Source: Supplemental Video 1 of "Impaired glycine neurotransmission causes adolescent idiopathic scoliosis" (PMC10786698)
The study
The authors look for gene variants in people with adolescent idiopathic scoliosis, a sideways curvature of the spine, and study one gene, SLC6A9, which encodes the glycine transporter GLYT1. They use zebrafish carrying a mutation in slc6a9 to test whether and how this gene affects body axis, movement and neural activity in the spinal cord.

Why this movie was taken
It is the wild-type member of a set of three; the other two show slc6a9 mutant larvae of the same age. A single wild-type larva, 7 days post fertilization, is filmed in a single panel in ordinary transmitted light, free to move inside a round, bright chamber. There is no fluorescent marker; colours are those of the camera image. No clock, label or scale bar is printed, and the frame interval, playback speed and scale are not stated for this movie (450 frames).

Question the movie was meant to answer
What are the body shape and the swimming behaviour of a wild-type larva at this age, as a reference for the mutants?

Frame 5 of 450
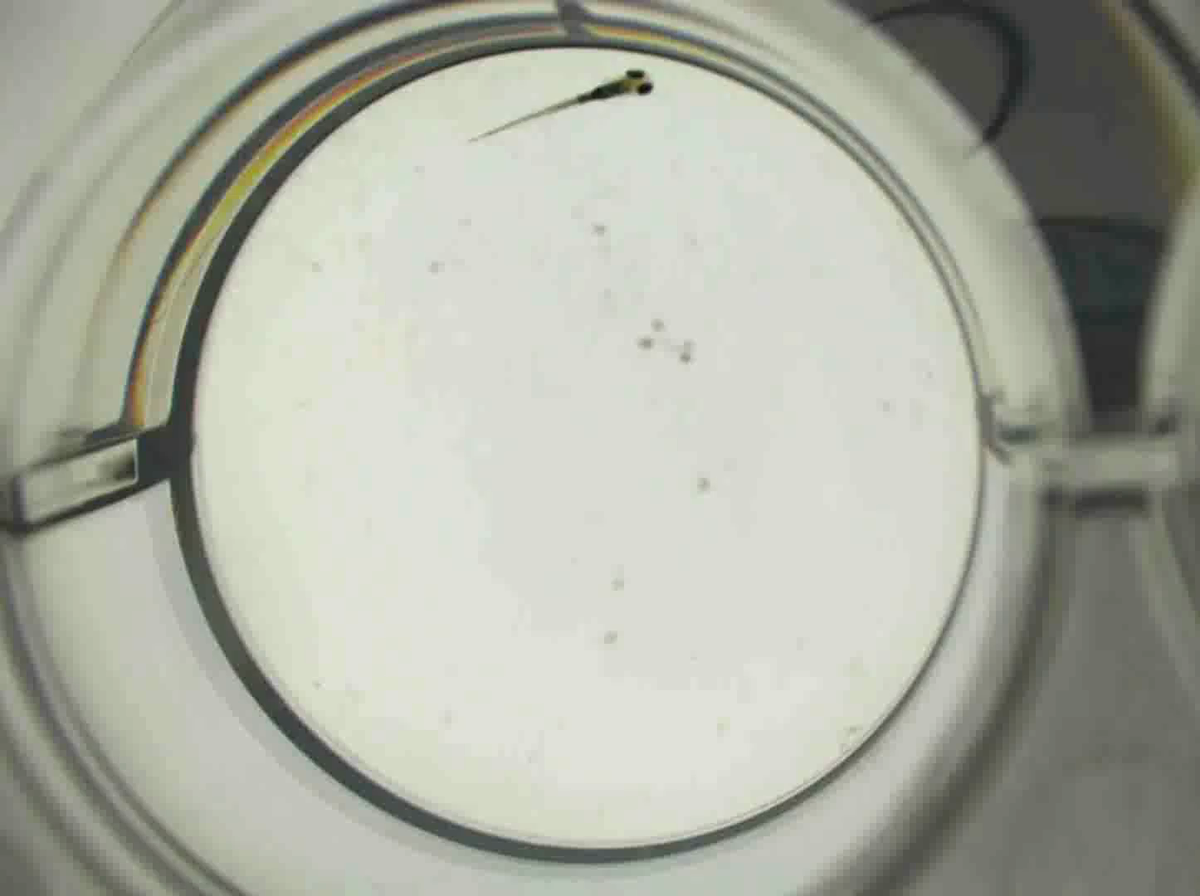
The system is a free-swimming zebrafish larva whose hindbrain and spinal cord turn commands into left-right bending of the trunk. In zebrafish generally, descending neurons start a swim, excitatory spinal interneurons drive motor neurons on one side, and glycine-releasing neurons that cross the midline silence the other side, so the two sides contract in turn and a bend travels tailward. GLYT1, found mainly on glia, takes glycine back up from around synapses and so limits that inhibition; without it, glycine would be expected to linger and disturb the rhythm. This wild-type fish has the transporter intact and sets the reference for posture and for the beat-and-glide swimming usual at this age, short bouts separated by rests.

Here the larva lies near the chamber wall with its body axis straight from head to tail tip, so neither a fixed curve nor an active bend shows. Both heavily pigmented eyes are visible from above, which means it is holding itself dorsal side up; balance from the inner ear and probably an inflated swim bladder support this. The slender, nearly transparent tail is mostly swimming muscle around the notochord. The straight posture fits a pause or a glide between bouts, but one frame cannot separate them.

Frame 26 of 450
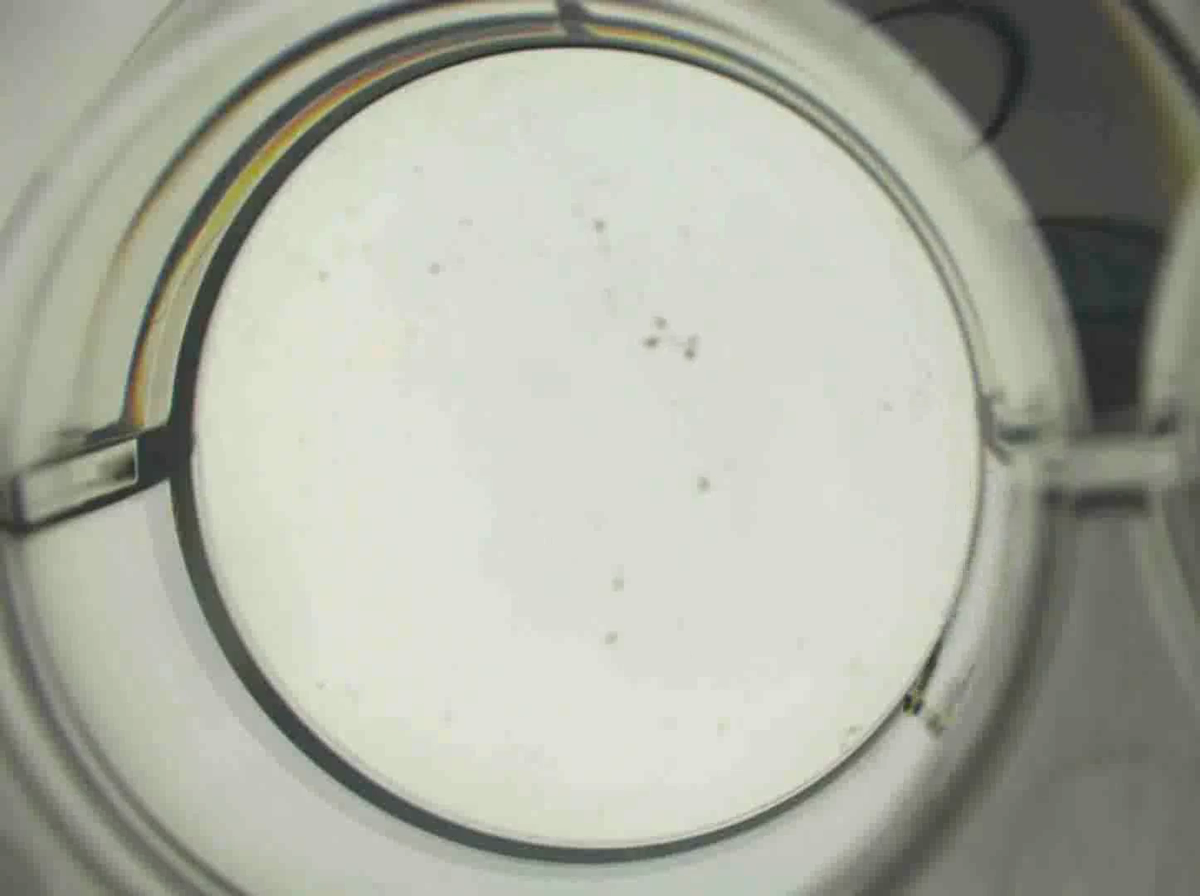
The spinal swimming circuit is now driving repeated forward propulsion: the larva travels head first along the wall, covering roughly a third of the chamber's rim. Progress is uneven. It advances about a body length, smeared by its own speed, then moves little, then advances again, as expected if motor neurons fire in short bouts separated by glides. The tail beats themselves are not resolved, so left-right alternation is inferred from the propulsion.

Midway, the larva meets the wall nose first with its tail angled into the open water, then swings its body nearly parallel to the wall and continues. This turn probably reflects a stronger bend on one side, guided by touch or vision, although the wall could also deflect it passively. Wall-following is common in larval zebrafish. The trunk is straight again around this turn, arguing against a fixed curve; in the current frame the wall partly hides the tail, so posture cannot be judged.

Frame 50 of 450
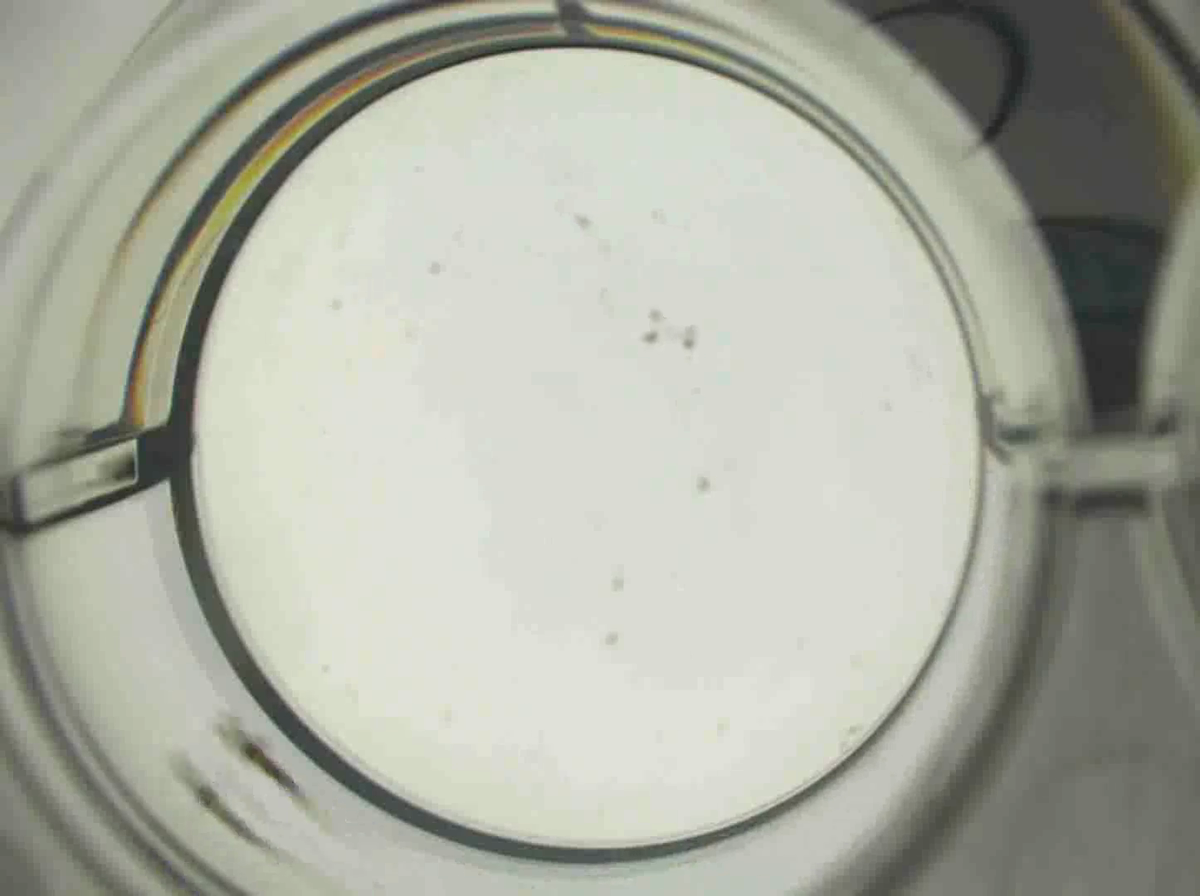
The spinal swimming circuit works in discrete bouts divided by rests. The larva continues in the same direction for just over a quarter of the circuit in five surges of about half to one body length. Each surge is over within one or two frames and is followed by one to four frames in which the fish scarcely moves. The current frame smears its head forward from the last resting place, probably the start of a sixth bout. Descending drive to the motor neurons therefore probably falls and returns with every bout. In other work, larval bouts last about a tenth of a second with one to two seconds of stillness between them (PMC6989119). Individual tail beats remain unresolved here.

Its heading follows the wall in steps, shifting with the surges and holding during the rests, and the trunk and tail stay straight where clearly visible. The larva is therefore probably steering with small, brief side-to-side differences in muscle contraction, helped by the wall, rather than holding a bend. Both eyes remain visible from above, so dorsal-up balance persists during propulsion. The paired fish is the wall's reflection, not a second larva.

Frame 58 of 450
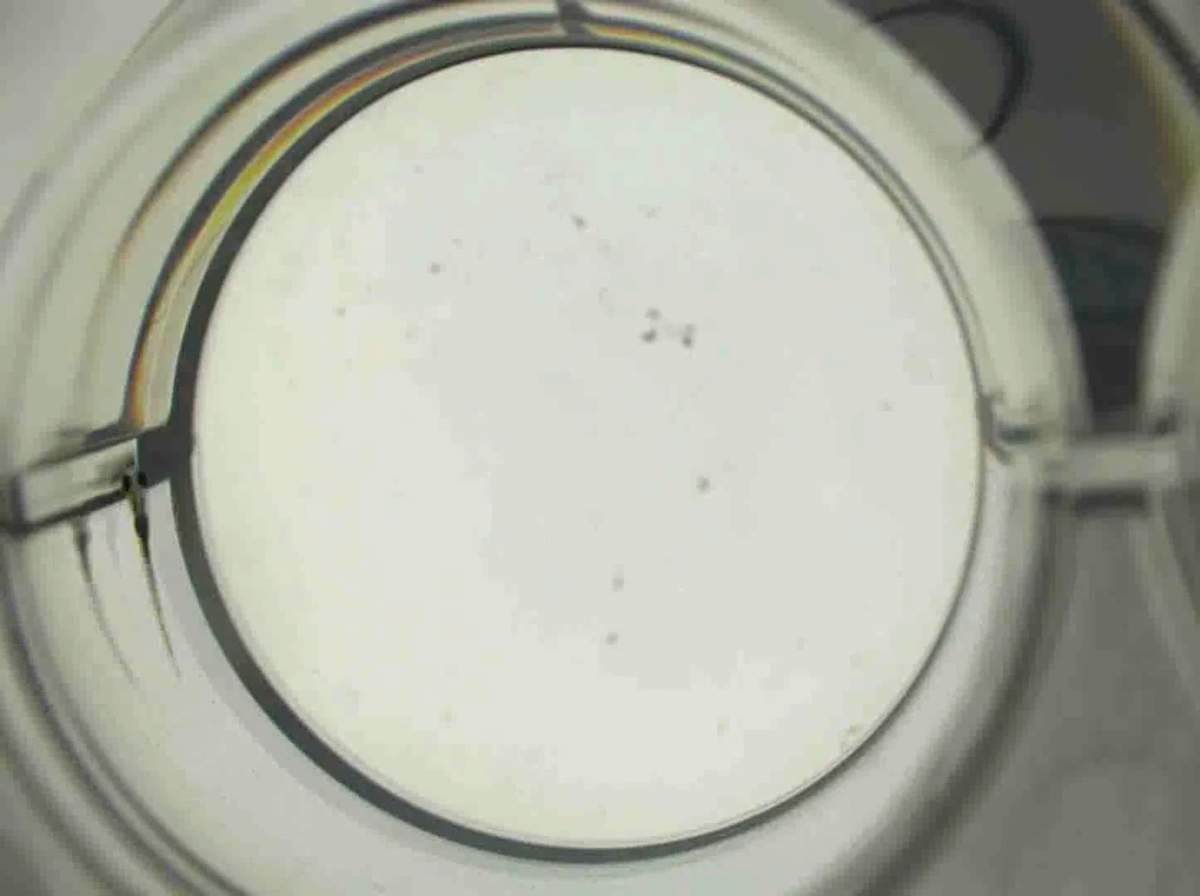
The spinal circuit keeps working in clearly separated bouts. The larva finishes the bout suspected in the last note, rests in one spot with its trunk straight, surges forward about half a body length, stops again, then makes a similar surge that brings its head to the fitting interrupting the wall. The stops are almost complete, as expected when motor neuron drive ends and water drag quickly halts so small an animal. Descending neurons in the hindbrain and midbrain probably restart each bout, while the spinal cord generates the beats, still too fast to resolve here.

The heading turns by roughly 10 to 20 degrees with each surge and not during the rests. Steering is therefore probably built into each bout as slightly stronger contraction on one side, although wall contact could contribute. Between bouts the trunk returns to straight, with only a slight tail curve now, so the muscles on both sides appear to relax fully.

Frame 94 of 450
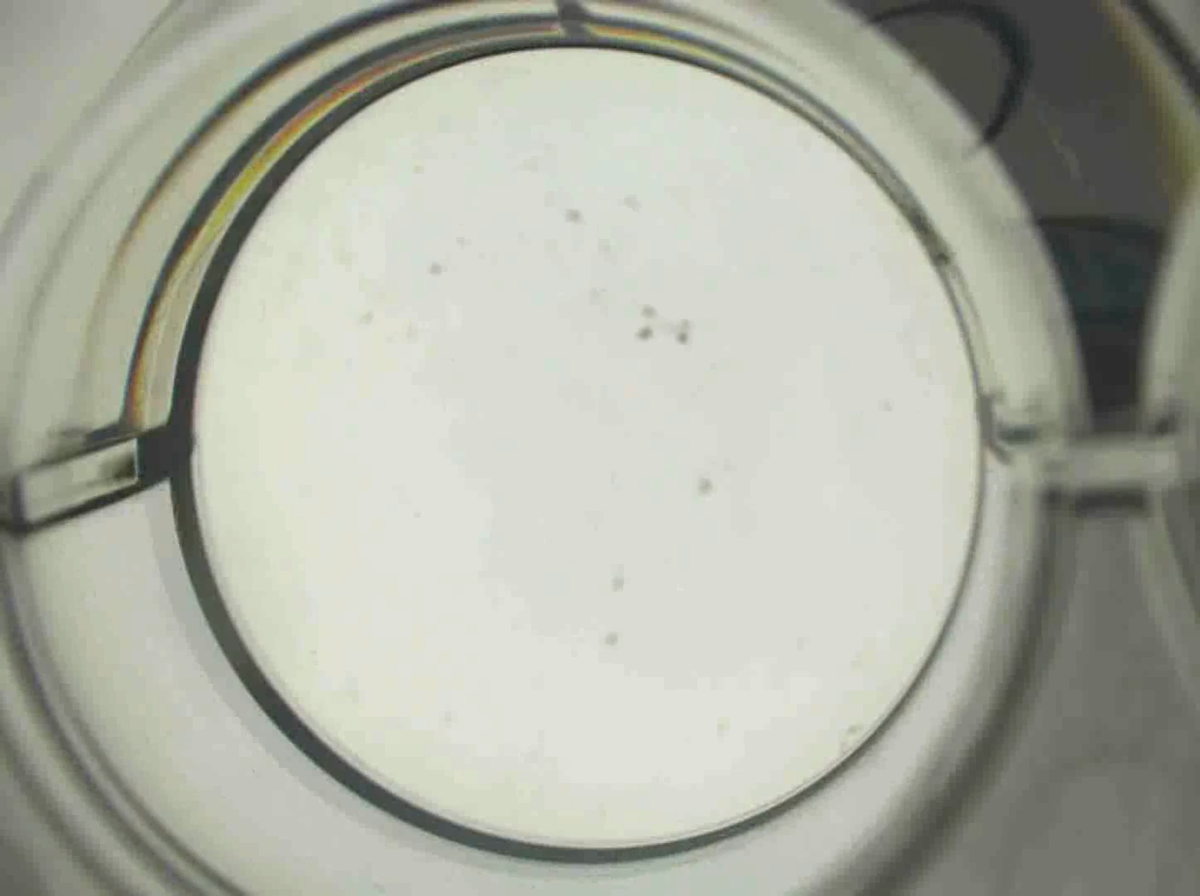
The spinal circuit keeps producing forward bouts without a visible reversal: the larva passes the fitting and follows the wall in the same direction for more than a third of the circumference. It makes about eight separate surges, mostly a third to nearly one body length each, and holds almost still for one to six frames after each. The longest stop so far, about six frames, comes before it reaches the upper wall mark. Descending drive therefore probably switches off and on again with every bout rather than staying high.

Midway, one surge leaves the larva with its nose obliquely against the wall and its straight tail angled into open water. It rests there for about four frames, then within a single frame swings roughly 60 degrees and comes out almost two body lengths farther on. Because the swing starts from rest, passive sliding alone is a poor explanation. A stronger contraction on one side, perhaps prompted by snout contact, is more likely, although the wall may have guided the path afterward. The trunk is straight as it enters this turn, arguing against a fixed curve. The wall now obscures the body, preventing a posture reading.

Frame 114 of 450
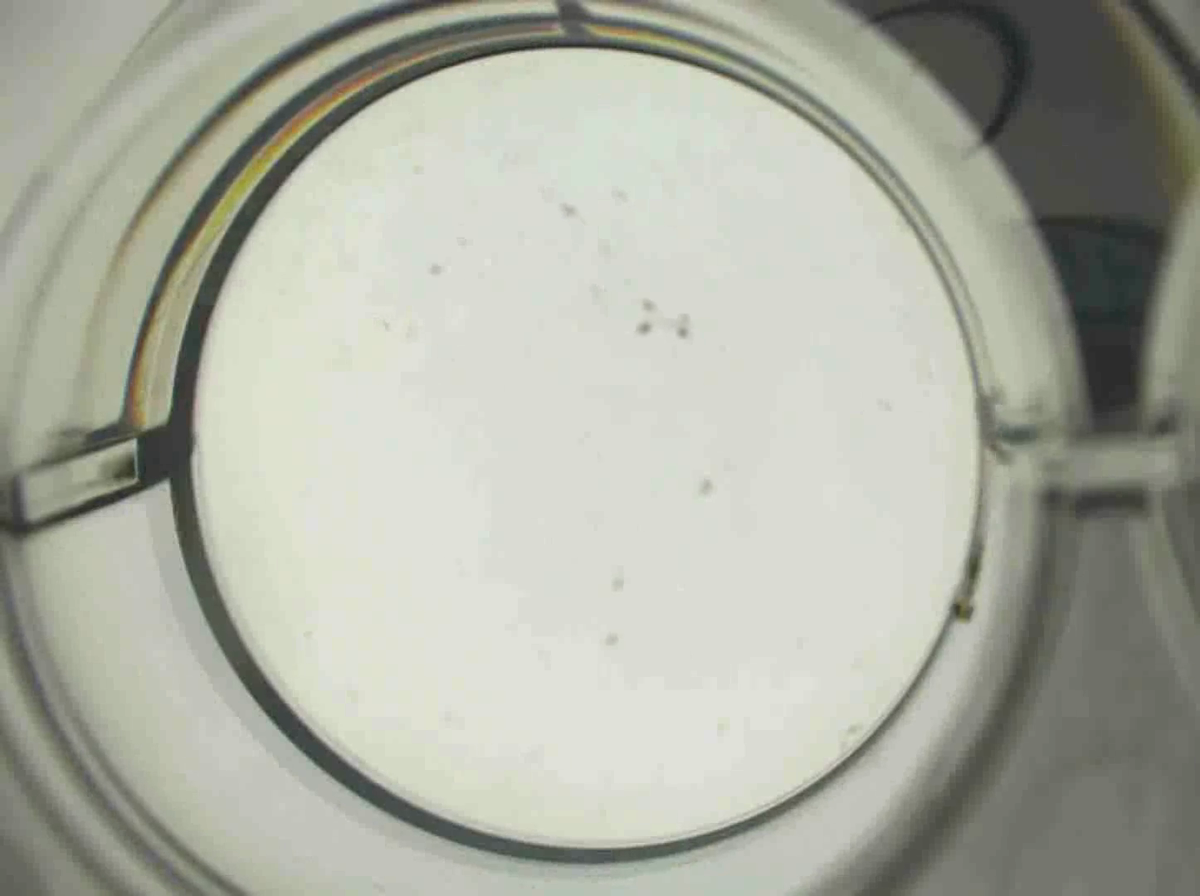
The spinal circuit continues in separate bouts with full rests. The larva makes three surges of a little over half a body length each along the wall, passing the second fitting, and holds still for about three frames after the first two. After the third it rests for about five frames, then makes a weaker surge of roughly a quarter of a body length and stops again, still holding that position in the current frame. The slightly longer pause and weaker surge probably reflect changing descending drive rather than fatigue, since a longer rest earlier was followed by strong swimming.

Its heading shifts by roughly 10 degrees with the last surge and not during the pauses on either side, supporting small turns built into bouts, although the curved wall may still guide it. At the visible rests the trunk looks essentially straight, with no persistent bend to one side, as expected if motor drive ends on both sides together. The wall's refraction blurs the tail tip, so a slight curve there could be missed.

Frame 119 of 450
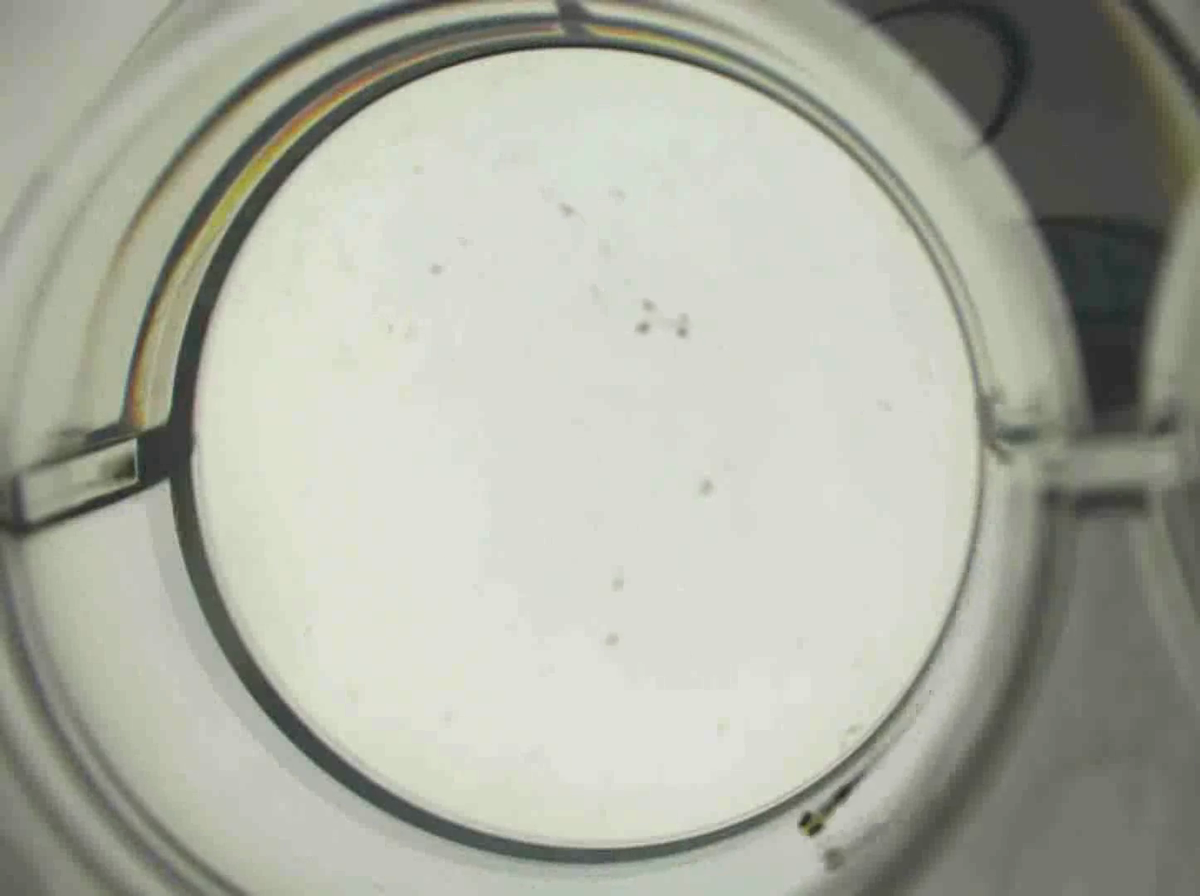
The spinal circuit produces two brief swims separated by a rest, so the bout-and-pause pattern continues. The larva leaves its resting place and advances about two-thirds of a body length along the wall. It creeps slightly forward, probably the end of a glide, then holds still. Next its outline smears as it accelerates, and it comes out nearly a body length further on. The near-complete stop fits motor neuron drive ending and water drag absorbing the remaining momentum, with a new descending command starting the second bout. The sharp current outline suggests that this bout is slowing, but a stop is not yet shown.

The heading again rotates by roughly 15 degrees with each surge and hardly at all during the rest, supporting small turns made within bouts, whether by muscle asymmetry or wall guidance. The trunk is nearly straight at rest and now. A gentle tail curve along the wall may be residual bending or refraction, so it is weak evidence of body shape.

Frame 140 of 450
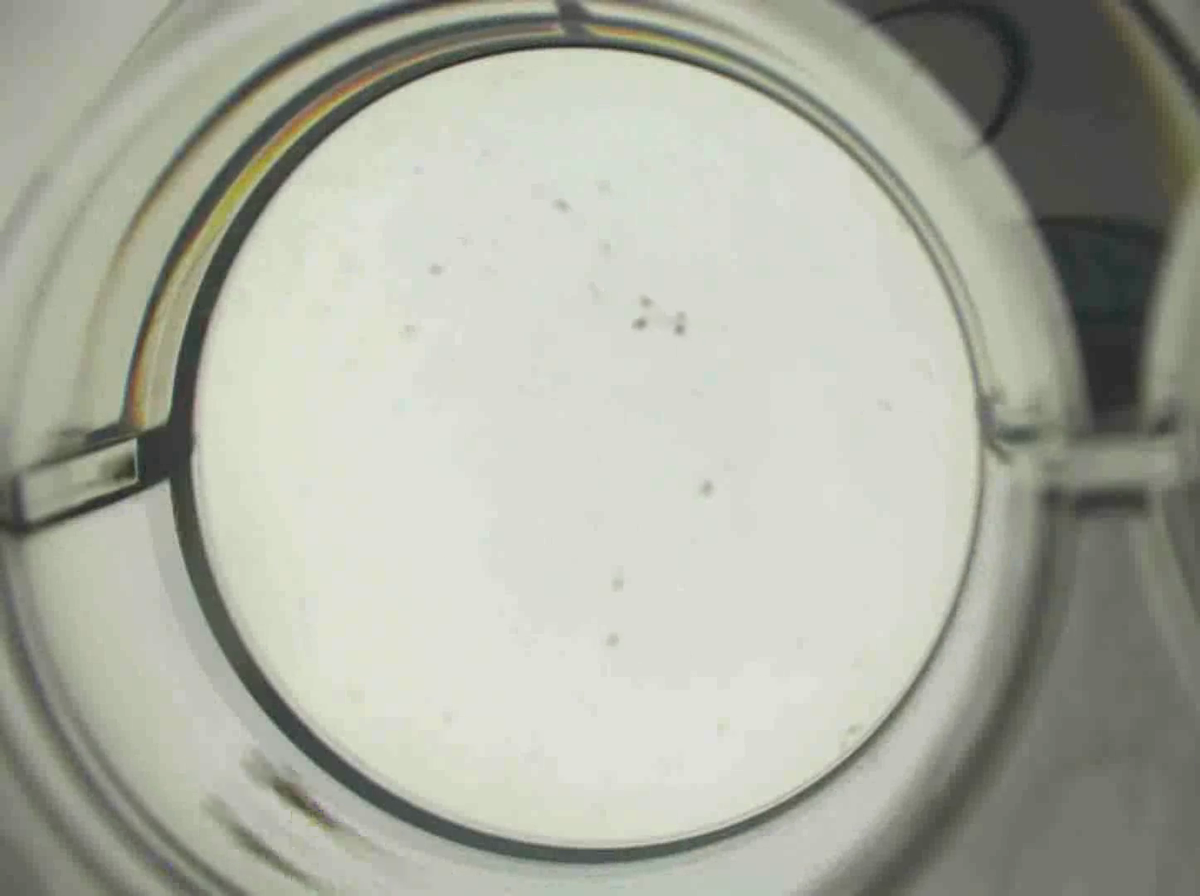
The spinal circuit repeats its bout-and-rest cycle at an even pace. The bout that looked as if it might be slowing in the last note does end in a stop. The larva then makes five more surges of roughly 0.4 to 0.8 body length, each followed by about two frames of near-complete stillness. Together they carry it around roughly a fifth of the circumference. The current frame smears the head and trunk along the direction of travel as the next bout begins. The even spacing suggests that descending neurons restart the rhythm at regular intervals after each silence; the tail beats themselves remain unresolved.

The heading turns by roughly 80 degrees in all, during the surges and not the rests, which fits turns made within bouts but also simple wall-following. Midway, part of the body lies outside the camera's view, but just before the current frame the visible fish is sharp and at rest: both eyes face up and the trunk is nearly straight. Balance and a straight axis therefore persist between bouts, with no fixed curve.

